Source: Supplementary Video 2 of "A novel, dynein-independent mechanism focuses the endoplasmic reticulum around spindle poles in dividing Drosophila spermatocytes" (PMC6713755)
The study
The authors image living spermatocytes in whole testes dissected from third-instar Drosophila larvae, through the first meiotic division, and test whether microtubule motors, mainly dynein, affect where the endoplasmic reticulum (ER) lies. They compare control cells with cells in which motors are suppressed by RNAi.

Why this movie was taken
It is the control (no motor suppression) with a second set of labels. Left panel, greyscale: Ana1-tdTomato (centrosomes) and H2A-RFP (histone, marking the nucleus/chromatin), both in the same channel. Middle, greyscale: GFP-PDI (ER). Right: merge, with Ana1 and H2A red and GFP-PDI green. Confocal, one focal plane shown; only one centrosome of the cell of interest is visible in it. Parts of neighbouring cells are also in view. One frame per minute, played at 4 frames/s. The printed clock is in minutes relative to nuclear envelope breakdown (NEB = 0), from -30 to 58; NEB was scored as the time when diffuse nuclear H2A-RFP dissipates. Scale bar 5 µm.

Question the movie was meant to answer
How is the ER distributed relative to the centrosome over time in a control spermatocyte, and does that distribution change?

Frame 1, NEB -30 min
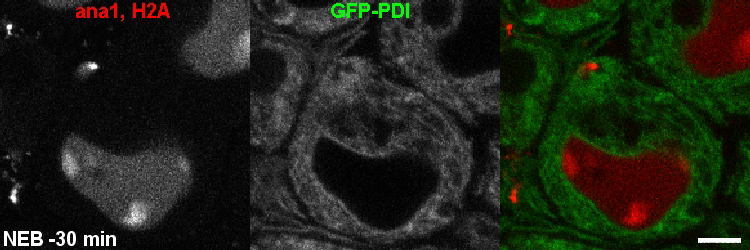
This is a primary spermatocyte in an intact larval testis, late in the long G2/prophase that precedes meiosis I. Its ER, marked by the luminal protein GFP-PDI, is one continuous membrane system that includes the nuclear envelope and must be shared between the daughter cells. Centrosomes, marked by Ana1 in their centrioles, organise microtubules with their minus ends inward, so minus-end-directed dynein could carry ER toward them. In other work, ER gathers around spindle poles and asters in dividing cells. This control should show when, or whether, such an association arises with motors intact.

At 30 minutes before breakdown, the nucleus is closed: H2A is diffuse within a sharp boundary that excludes PDI, and three brighter chromatin masses lie at its edge, probably the major bivalents in their separate territories. The visible centrosome is still near the cell cortex, roughly 8 µm from the nucleus, consistent with the known docking of spermatocyte centrioles at the plasma membrane. The nucleus is indented on its centrosome-facing side; the cause is not clear here. ER fills the cytoplasm as a fine network and rims the nucleus, with at most a slight enrichment near the centrosome. The darker patches between them are probably other organelles, such as mitochondria, excluding ER.

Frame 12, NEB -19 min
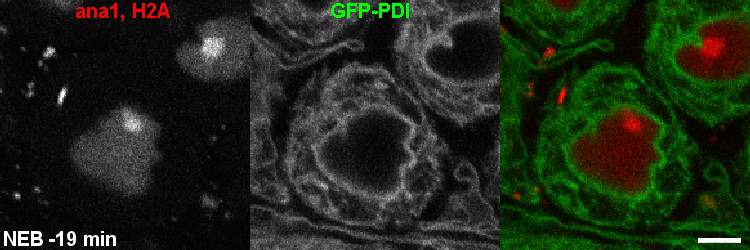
The spermatocyte is still in prophase with a closed nucleus, but its membranes are being rearranged before breakdown. Diffuse H2A stays inside the envelope and PDI outside. The indentation facing the centrosome fills out by about -23 min, then the envelope becomes ruffled on the side away from this centrosome. Microtubule forces or slackening of the envelope could cause the folds; neither is visible here. The nuclear section shrinks abruptly between -23 and -21 min as one bivalent leaves view, so this probably reflects a different level through the nucleus more than a loss of volume.

The ER shifts from a fine, hazy network to more distinct strands around dark spaces, with a stronger perinuclear rim, though a focus change may contribute. Ana1 now shows a rod about 2 µm long, fitting the long centrioles of spermatocytes. It remains at the cell edge, with the nucleus now about 5 µm away. ER has not gathered around it; even the slight earlier enrichment is gone, so association with the centrosome has not yet begun.

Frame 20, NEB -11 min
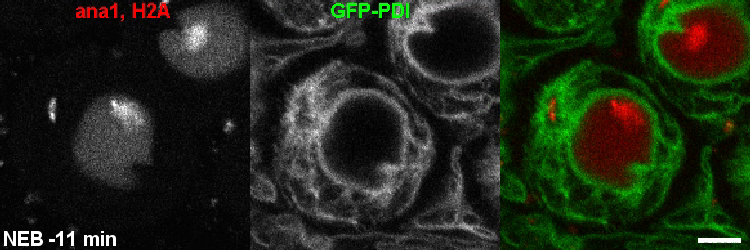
The spermatocyte's ER is beginning to gather around its centrosome about 11 minutes before breakdown, while the nucleus still retains diffuse H2A and keeps its PDI-lined boundary. A patch of ER first fills the space between nucleus and centrosome at -18 to -16 min. PDI within 2.5 µm of the Ana1 rod then rises from about 0.8 times the level elsewhere around the nucleus at -19 min to 1.9 times at -11 min, when ER also lies on the cortical side. The rise continues across focus shifts. Astral microtubules probably guide it: spindle poles of asl mutant spermatocytes, whose centrosomes are disrupted, fail to recruit ER (PMC4554919). Dynein need not be the mover, because a dynein-RNAi spermatocyte in this study still draws ER to its cortical centrosome. In a tubulin-labelled control from the study, bright asters are present some 20 minutes before ER gathers, so a cell-cycle switch may set the timing.

The ruffles opposite the centrosome give way to one persistent, ER-lined fold. The indentation facing the centrosome reappears at -18 min, so its earlier loss probably reflected focal level, as does the abrupt nuclear shrinkage at -15 min.

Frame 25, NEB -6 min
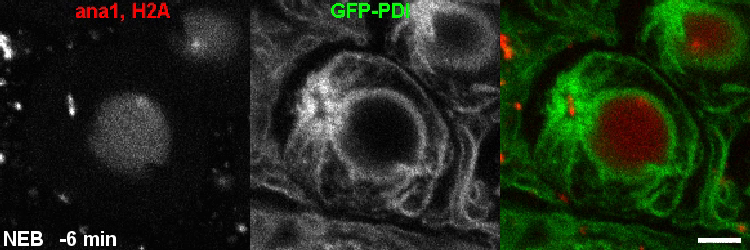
The spermatocyte is concentrating its ER into an aster-like cluster around the centrosome while its nucleus is still closed. By -9 to -8 min the earlier patch has become a dense mass surrounding the Ana1 rod on both its nuclear and cortical sides, with small PDI-poor spaces at its core, probably centrosomal material or other organelles excluding ER. At -7 to -6 min, ER strands fan from this mass into the cytoplasm and along the nuclear envelope. PDI near the rod reaches almost three times the level elsewhere around the nucleus. The far side keeps sparser strands around large dark spaces, as expected if existing ER is being redistributed.

This radial pattern strengthens the case that ER lies along astral microtubules, though they are not labelled here. It does not show which motor, if any, brings the membranes in; attachment to growing or flowing microtubules, or another motor, could do it as well as dynein. A focus shift at -7 min, when the bivalent leaves view, may sharpen the strands, but the gathering began before it.

The centrosome now lies only about 3 µm from the nucleus. Retained H2A and the persistent ER-lined fold show that this gathering does not require envelope breakdown.

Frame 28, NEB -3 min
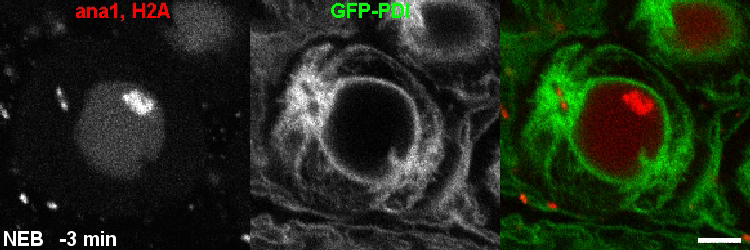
The spermatocyte holds its ER cluster around the centrosome as breakdown approaches, so the gathering looks sustained rather than transient. The dense PDI mass and its radiating strands persist from -6 to -3 min with little further growth. The PDI-poor core largely coincides with the Ana1 signal, forming a slit around the rod at -4 min. This favours centrioles and their pericentriolar material as what excludes ER, with membranes packed just outside, probably along astral microtubules.

Ana1 resolves into two segments, consistent with a centriole pair. The centrosome lies about 2 µm from an envelope that looks flattened beside it, perhaps pressed by the aster and crowded ER. The opposite fold now projects inward as a sharper notch with more ER behind it; an out-of-plane second aster could contribute, but none is visible. The bivalent's return, wider nucleus and crisper rim partly reflect focus.

H2A stays steady in the nucleus until -4 min. At -3 min the nucleoplasm is about 15% dimmer and the cytoplasm slightly brighter, probably the first leak through the envelope, although its PDI rim is unbroken. By then most of the ER gathering is already done.

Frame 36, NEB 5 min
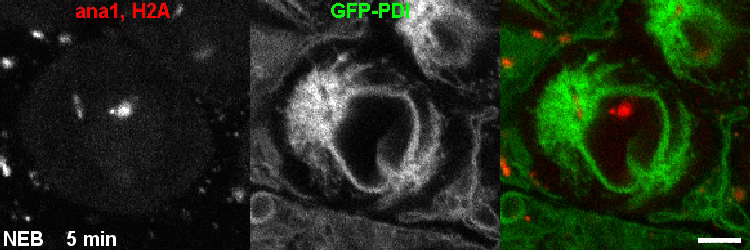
The spermatocyte's envelope becomes permeable over about three minutes, but its surrounding membranes stay in place. Diffuse H2A falls to about two thirds of its earlier level by -2 min and under half by 0 min, while a faint haze spreads through the cytoplasm. A nearly continuous PDI rim persists, suggesting pore disassembly or local openings: in these cells the envelope opens beneath the centrosomes while its sides persist (PMC5957430). Because PDI is luminal, its earlier exclusion showed where membranes lay, not impermeability. Some H2A haze stays brighter inside than outside, so mixing looks incomplete, though out-of-focus chromatin could contribute.

The ER cluster spreads into a dense, feathery cap around Ana1: its bright area grows from about 44 to 56 µm², although PDI right beside the rod hardly rises after -2 min. Opposite, strands converge on the deepening fold, making an out-of-plane second aster more likely. The envelope becomes angular, perhaps under microtubule forces.

The bivalent leaves the envelope and appears as changing clumps inside, perhaps from condensation, microtubule capture or passage through focus. A neighbouring spermatocyte loses diffuse H2A slightly later, consistent with near-synchrony within a cyst.

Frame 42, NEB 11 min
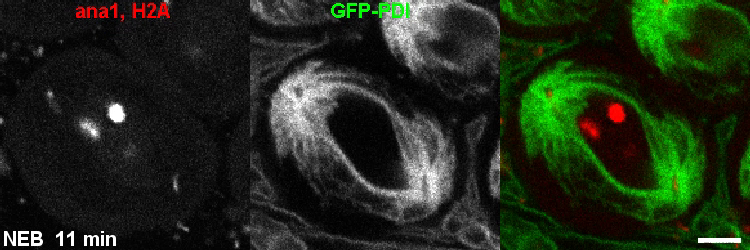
The spermatocyte is turning its ER into a two-poled, spindle-shaped shell around the former nucleus. At 11 min a second Ana1 rod comes into view inside the opposite ER mass, about 18 µm from the first. This supports the suspected second aster and shows ER gathered at both poles. The one-sided look until now was largely a matter of focal plane.

Between 5 and 8 min little changes. From 9 min the membrane-bound space lengthens along the pole-to-pole axis, and curved PDI layers run along its flanks between the two caps, with little ER left in the outer cytoplasm. This resembles the layered membranes known around fly meiotic spindles. Microtubules are probably shaping them, though a tilting plane may contribute. The edge facing the first pole becomes ragged, perhaps where microtubules enter.

Compact bivalents are now distinct. One closes from about 9 to 5 µm from the first centrosome between 7 and 10 min, suggesting kinetochore capture in prometaphase; they are not aligned. In other spermatocytes, kinetochores start such jumps about five minutes after breakdown (PMC5957430).

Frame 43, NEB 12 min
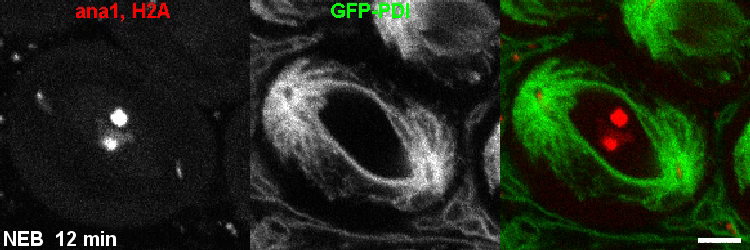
The spermatocyte is probably bringing its bivalents toward the spindle equator, within an ER shell that barely changes. At 11 min one bivalent lay about 6 µm from the first centrosome. At 12 min the two compact bivalents sit side by side, each about 9–10 µm from either Ana1 rod, with a fainter chromatin haze beside them. If the lower one is the same bivalent, it moved roughly 3 µm away from the pole in a minute. This would fit a sudden kinetochore jump, as its second homologue's kinetochore captures microtubules from the opposite pole. Tracking in fly spermatocytes shows such jumps but only about one reorientation per cell, so repeated switching between poles is not expected (PMC5957430). Alternatively, it left the plane and the faint chromatin seen near the middle at 11 min came into focus. One frame cannot establish stable alignment.

Both ER caps remain packed around their centrosomes, joined by PDI layers along the flanks. The poles stay about 18 µm apart while their axis tilts slightly, so the ER caps appear to follow the centrosomes. PDI is still excluded from the chromosome space, so its membrane boundary holds as the chromosomes move.

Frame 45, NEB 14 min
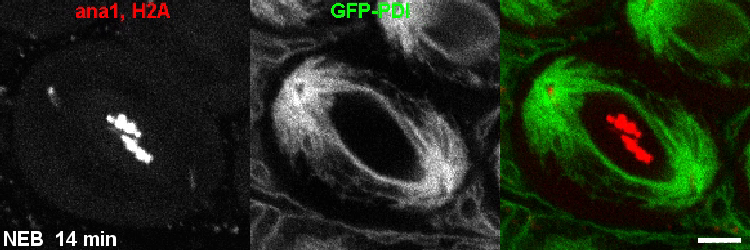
The spermatocyte's bivalents are probably now bioriented and under tension, with each homologue pulled toward a different pole. The compact chromatin bodies seen at 12 min give way to two tapered ones at 13 min. By 14 min these are knobbly bars about 4 µm long, both lying nearly parallel to the pole-to-pole axis. Opposed kinetochore pulling would stretch a bivalent this way, although other bivalents entering focus or rotating could contribute. The bars are staggered: one is near the middle, while the other sits about 7 µm from the second pole and 12 µm from the first. They have therefore not formed a tidy plate, and with no clear separation of homologues, anaphase has not visibly begun.

The ER shell holds its form, with dense caps around both Ana1 rods, layers along the flanks and PDI excluded from the chromosome space. The poles separate slightly, from about 18 to 19 µm in this plane, and the caps stay with them. ER association with centrosomes therefore looks stable while the chromosomes are rearranged.

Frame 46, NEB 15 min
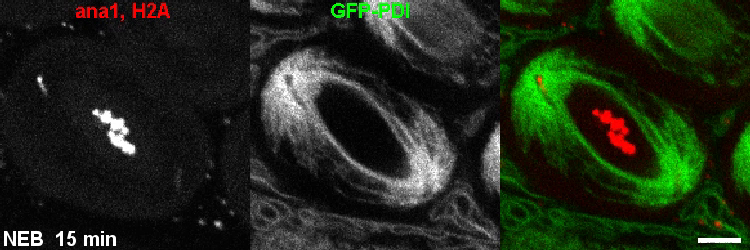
The spermatocyte still appears to be in metaphase or late prometaphase, with its bivalents under tension but not separating. The two staggered bars seen at 14 min now overlap as a single knobbly chain about 7 µm long, still running roughly along the pole-to-pole axis rather than across it as a plate. Its centre lies about 10 µm from the first Ana1 rod and 9 µm from the second, close to where the pair was centred a minute ago. The bivalents have probably slid alongside each other as opposed kinetochore pulling adjusts their positions, though a slight change of plane could also make them overlap.

The whole cell drifts by 1–2 µm, and both poles travel with it, staying about 19 µm apart. The ER caps and flanking layers keep their arrangement. More of the first Ana1 rod is in view, inside a narrow PDI-poor slit, which again fits centrosomal material excluding ER while membranes pack around it.

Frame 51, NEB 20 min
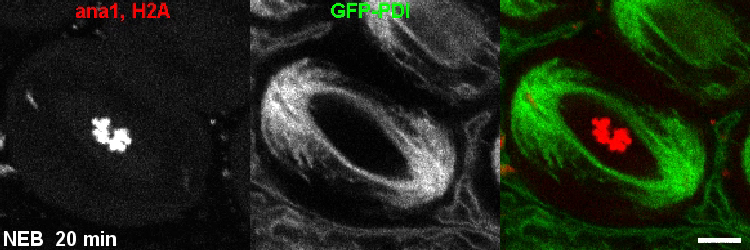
The spermatocyte has gathered its bivalents into one compact group at the spindle equator, which fits metaphase I. The staggered chain shortens abruptly between 15 and 16 min into a lobed cluster about 5 µm across that then holds its place. By 20 min its centre lies about 10 µm from each Ana1 rod, as expected if opposed kinetochore pulling is balanced. Focus may contribute to the sudden compaction, but the stable midway position supports congression. At 20 min a cleft opens between two lobes. This could be neighbouring bivalents coming apart in this plane or the first loosening of homologues; one frame cannot show that anaphase has begun.

The poles edge apart from about 19 to 20–21 µm while the spindle axis rotates several degrees. Both ER caps and the elongated chromosome space turn with it, so ER stays coupled to the spindle rather than to a fixed part of the cortex. ER strands trail from the caps like a brush, probably along astral microtubules, and PDI remains excluded from the chromosomes.

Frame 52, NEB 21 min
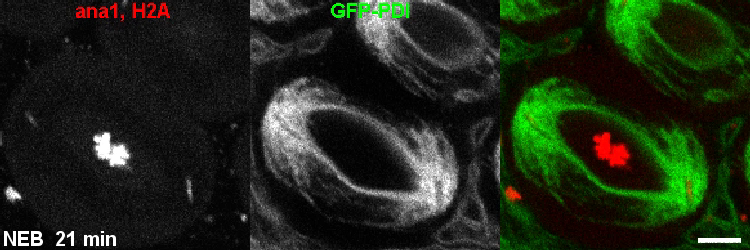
The spermatocyte is still holding its bivalents together at the spindle equator, so anaphase I has not visibly begun. The cleft that opened between two chromatin lobes at 20 min has largely closed, leaving a compact group midway between the Ana1 rods, about 10 µm from each. The cleft was therefore probably bivalents shifting against one another, or a slightly different level through them, rather than homologues coming apart. A pause like this fits metaphase I, when balanced kinetochore pulling keeps the bivalents centred while homologues remain linked.

The poles stay about 20 µm apart, and the ER caps stay packed around both centrosomes as the cell and its neighbour shift together by about 2 µm, probably tissue drift. The second Ana1 rod brightens while the first fades, indicating a small change of focus. That could also explain the chromosome space looking broader and more angular along one flank. PDI remains excluded from this space.

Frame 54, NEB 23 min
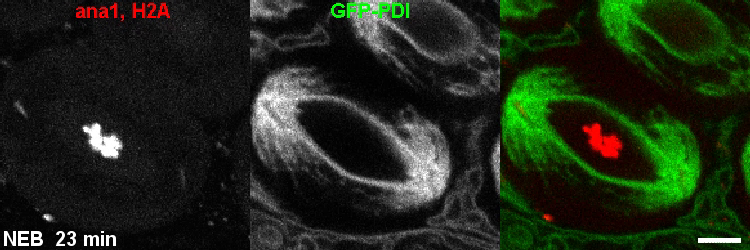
The spermatocyte is holding in what looks like metaphase I, with its homologues still together. The chromatin group stays midway between the Ana1 rods, about 10 µm from each, and the poles remain about 20 µm apart, so there is no sign yet of chromosome separation or anaphase spindle lengthening. A small knob on the group stands out toward the first pole at 22 and 23 min. It may be a kinetochore region under poleward pull or the tiny fourth-chromosome bivalent, but it is too slight to count as separation.

The ER caps stay packed around both centrosomes as the whole cell drifts, so the association remains stable through this pause. The inner edge of the first cap becomes jagged where it faces the chromosomes, perhaps where spindle microtubules pass between membranes into the PDI-free space. ER strands along one outer flank look shorter and sparser by 23 min, but the second Ana1 rod also fades, so a changed focal level could explain this rather than further ER gathering.

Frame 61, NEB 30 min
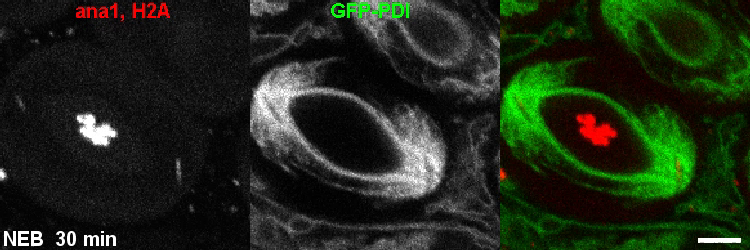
The spermatocyte is still holding in metaphase I at 30 minutes, with no sign that its homologues have been released. The chromatin group stays near the spindle equator, 9–11 µm from each Ana1 rod, and the poles remain about 20 µm apart. A cleft between chromatin lobes deepens from 25 to 28 min and then partly closes, as at 20–21 min, so it probably reflects bivalents shifting under balanced kinetochore pulling, or turning through focus. A wait after alignment need not mean an error: in other spermatocytes the last bivalent is bioriented about 15 minutes after breakdown, and losing the spindle checkpoint brings anaphase forward by about 10 minutes (PMC5957430). The cell may already have satisfied the checkpoint and be degrading securin and cyclin B, but nothing here reports either.

Both ER caps keep their hold on the centrosomes. Along one flank, the loose strands seen at 23 min are replaced by long, thin PDI layers outside the main shell, running parallel to it and into the caps. Membranes may be aligning along microtubules, but the second Ana1 rod brightens by 30 min, so a changed plane could reveal layers already present. PDI remains excluded from the chromosome space, which looks rounder and smoother-edged.

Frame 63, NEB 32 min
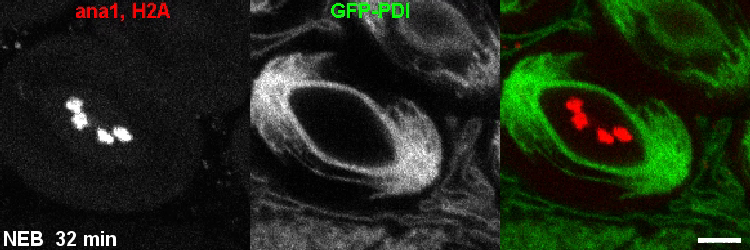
The spermatocyte enters anaphase I, releasing the homologues it has held together at the equator. At 31 min the compact chromatin group opens into a bent chain of four lobes. By 32 min it has divided into two pairs of lobes, one toward each pole, with a clear gap of roughly 2 µm. Unlike the earlier clefts, the split is spread along the spindle axis: the centres of the pairs move from about 3 to 5 µm apart within a minute. Fly males make no crossovers; their homologues are glued by SNM, UNO and MNM rather than by arm cohesion. Separase has probably cleaved UNO, which can release this glue (PMC9767379), freeing the homologues for kinetochore-driven poleward movement.

Ana1 is too faint at 32 min to measure both poles reliably, but the ER caps stay about as far apart and the shell does not lengthen. This suggests chromosome-to-pole movement first, without obvious spindle elongation. The ER stays clustered at both poles, its flanking layers unbroken, and no PDI enters the gap between the separating chromosomes. ER association with the poles therefore persists through anaphase onset.

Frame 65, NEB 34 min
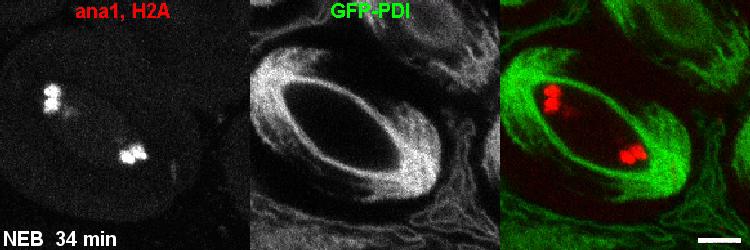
The spermatocyte pulls its homologues rapidly toward opposite poles in anaphase A. The centres of the two chromatin groups separate from about 5 to 9 µm in the first minute, then to 11–12 µm by 34 min, so the movement slows. The Ana1 rods remain about 20 µm apart where both can be made out at 33 min, and the second group ends about 5 µm from its rod. The spindle has therefore not measurably elongated; kinetochore microtubules are probably shortening. The paired lobes turn from a line along the axis to lie more across it, as if drawn level. Fainter chromatin trails the first group and moves the same way, probably homologues mostly out of focus rather than stuck at the equator.

The ER caps stay packed around both centrosomes, while the PDI-free space becomes slightly longer and narrower. Its membranes may be reshaping with the spindle. The loose outer layers along one flank largely disappear, but the second Ana1 rod reappears, so changed focus could contribute.

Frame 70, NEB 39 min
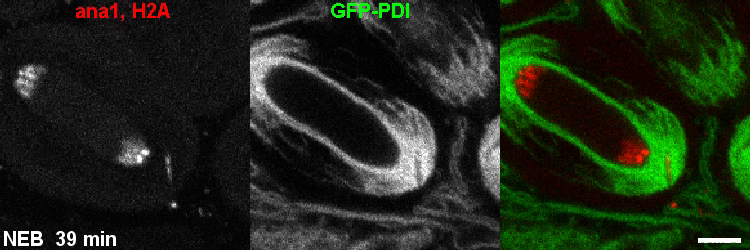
The spermatocyte has probably moved from anaphase A into spindle elongation (anaphase B) and is starting to loosen its chromosomes. The chromatin groups separate from 11–12 to about 15 µm, more and more slowly. The second group first closes from 5 to about 4 µm from its Ana1 rod by 37 min, finishing anaphase A, and then holds that distance, while the first moves outward together with the inner edge of its ER cap. Sliding midzone microtubules could drive this later separation, though the first rod is not visible, so pole separation cannot be measured.

From about 37 min, both groups turn from compact lobes into broader, dimmer, granular fans. This fits early decondensation at both poles, although focus could contribute.

The ER shell changes with the spindle: its PDI-free space lengthens from about 15 to 18 µm, narrows from about 7 to 5 µm, and by 39 min bends inward along one flank. No cleavage furrow is evident. ER stays packed around the second Ana1 rod, with a narrow slit beside it, and still caps the first pole, so each future daughter is positioned to inherit a share.

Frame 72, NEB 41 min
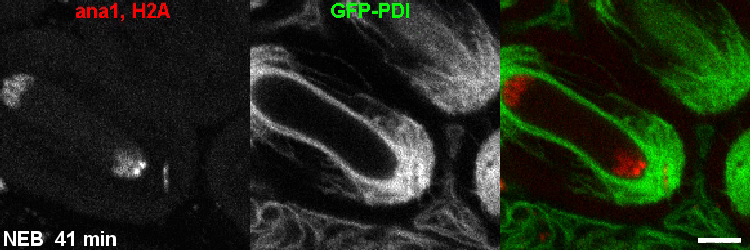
The spermatocyte continues slow anaphase B–like movement while its ER shell stretches with the spindle. The chromatin groups move from about 15 to 16 µm apart, but the second group stays about 4 µm from its Ana1 rod. The added distance therefore reflects little further chromosome-to-pole movement on that side, and supports pole separation, probably by sliding of midzone microtubules. The first rod remains out of view, so this is still indirect.

The chromatin keeps loosening: both groups become dimmer and more even, although bright grains persist at the second group's pole-facing edge.

The PDI-free space lengthens by roughly 1 µm and narrows in the middle as one flank bends further inward. Bundling midzone microtubules might draw the membranes in; a clear cortical furrow is still not visible. The second ER cap stays packed around its centrosome, while the first partly leaves view. PDI still does not enter the space between the chromatin groups, so the membrane boundary has not collapsed there.

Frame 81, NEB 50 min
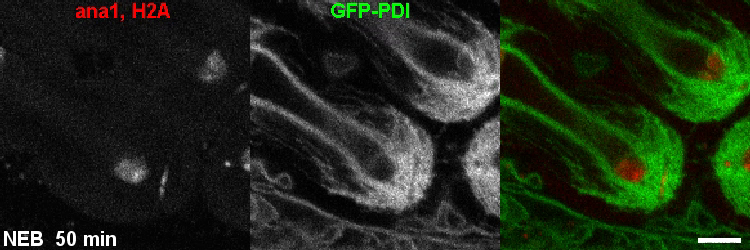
The spermatocyte is passing from late anaphase into telophase I, and its ER is probably starting to rebuild envelopes around the chromosomes. The chromatin groups separate from about 16 to 17.5 µm by 43 min; from 44 min the first is cut off by the edge of the view, and the visible part is at least 19 µm away by 47 min. The second stays about 4 µm from its Ana1 rod throughout, which again favours spindle elongation over further chromosome-to-pole movement.

As the second group loses its bright grains and becomes smoother and rounder, the membrane-bound space narrows. PDI haze builds up inside it from about 44–46 min, an ER strand crosses on the midzone side of this chromatin at 48 min, and by 50 min the chromatin lies in a small, PDI-poor pocket. The neighbouring spermatocyte also shows a PDI rim around its chromatin, making envelope reassembly more likely, although narrowing walls slightly out of focus could add haze.

No cortical furrow is clear. The ER cap still surrounds the second centrosome, so the association outlasts anaphase there.

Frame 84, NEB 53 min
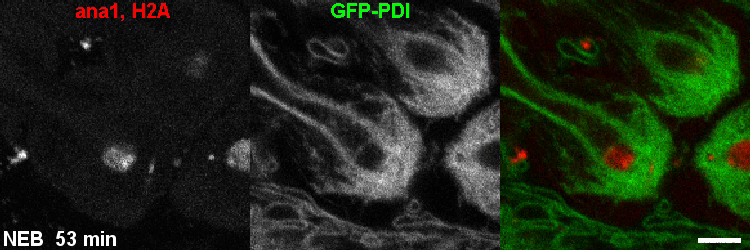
The spermatocyte appears to be completing the envelope around its visible daughter chromatin in telophase I, while ER stays packed at that pole. At 50 min the chromatin lay at the end of an open channel between the flanking PDI layers. By 52–53 min PDI strands cross more clearly on its midzone side, so it sits in a rounder, nearly closed PDI-poor pocket. The chromatin also becomes rounder and more even, consistent with continued decondensation, and one neighbour's PDI-poor space rounds up too. Because the plane is shifting, some of this closure could come from cutting through the curved membranes at another level.

The whole cell drifts by about 2 µm, but the chromatin stays about 4 µm from its Ana1 rod, so the pole's layout is preserved. The rod fades and its slit in the ER disappears, probably as it leaves focus, because ER still surrounds it. In another neighbour, a small Ana1 spot sits in a PDI-poor hole surrounded by dense ER, again showing membranes packed just outside a centrosome. In the faint cytoplasmic haze, the cell edge begins to curve in toward the channel on the midzone side at 52–53 min, possibly the start of the cleavage furrow in this plane.

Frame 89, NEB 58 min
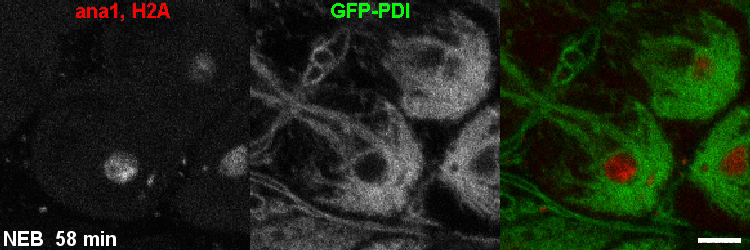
The spermatocyte is closing off its visible daughter nucleus and probably completing cytokinesis at the end of meiosis I. From 55 min a PDI rim separates the chromatin from the midzone channel, and the rounded pocket persists to 58 min with H2A inside. This strengthens the case for a reassembled envelope, although its permeability is untested.

The flanking ER layers, still apart at 53 min, draw together until they meet in an X-shaped waist by 57–58 min, about 12 µm from the nucleus. Strands approach this waist from both sides, and faint background signal shows a rounded cell end beside it. A contractile ring is probably squeezing the midzone and its membranes, with ER or somatic cyst-cell processes following the furrow. Actomyosin is unlabelled, and a changing plane could contribute, so full separation is unproven.

ER still surrounds the faint Ana1 rod, though PDI looks slightly more even. In this control, the centrosome-centred ER that formed before breakdown therefore persists into telophase.

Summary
A primary spermatocyte divides its chromosomes and its single ER network together, with the centrosomes organising both. At -30 min, the ER is spread through the cytoplasm and around a closed nucleus, with the centrosome near the cortex. ER gathers between centrosome and nucleus from about -18 min and surrounds the Ana1 rod by -9 to -8 min, while the nucleus still retains H2A. H2A disperses between about -3 and 0 min, but a PDI-lined boundary remains. The cap spreads, and by 11 min ER caps both poles and layers along the flanks as the outer cytoplasm loses ER. Bivalents shift in prometaphase and are grouped at the equator from about 16 to 30 min. Homologues separate at 31–32 min, reach 11–12 µm apart by 34 min, then separate slowly to at least 19 µm by 47 min, probably by spindle elongation. By 52–58 min, ER encloses the visible daughter chromatin and flanking layers meet at a waist, probably during cytokinesis. Astral microtubules probably organise the ER, as asl mutants with disrupted centrosomes fail to recruit it to poles (PMC4554919). Dynein is not clearly required: a dynein-RNAi spermatocyte in this study still draws ER to its cortical centrosome, although RNAi may leave some motor.

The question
ER distribution does change: it goes from spread out, with at most slight enrichment near the centrosome (-30 to -19 min), to strongly concentrated around it. Gathering begins at about -18 min. PDI near the rod, relative to elsewhere around the nucleus, is about 0.8 at -19 min, 1.9 at -11 min and 2.9 at -6 min, before breakdown, and then stays near 3. The cap's area still grows until about 4 min. The caps then stay with the centrosomes through metaphase (20 min) and anaphase (34 min); at 58 min ER still surrounds the visible centrosome, though more evenly. The movie answers this clearly for the first centrosome until it leaves view, and partly for the second, whose early stages are out of plane. It is one cell and one plane, with focus shifts, and cannot show what moves the ER.

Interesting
1. A PDI-lined shell encloses the chromosomes from breakdown through anaphase, although most diffuse H2A escapes; a faint H2A haze stays brighter inside. It may confine spindle components or exclude organelles. I am confident it persists, but unsure of its function; B-type lamin along it suggests that it derives partly from the nuclear envelope (PMC5004606). Injected dextrans of different sizes and laser cutting of the shell would test this.

2. Before breakdown, the envelope folds inward opposite the first centrosome, roughly where the second ER mass and later its Ana1 rod appear. The second aster may push or pull the envelope there, perhaps helping to open it. I am moderately sure of the spatial link and unsure of the cause. Three-dimensional imaging with tubulin, plus brief microtubule depolymerisation, would test it.

3. ER gathers well after asters exist: in the study's tubulin-labelled control, asters are bright from -34 min but ER enrichment rises only from about -12 min. A cell-cycle kinase may switch on ER attachment to microtubules. I am fairly confident of the delay, from one cell, and guessing at the switch. Acute Cdk1 inhibition while imaging ER and tubulin would test it.

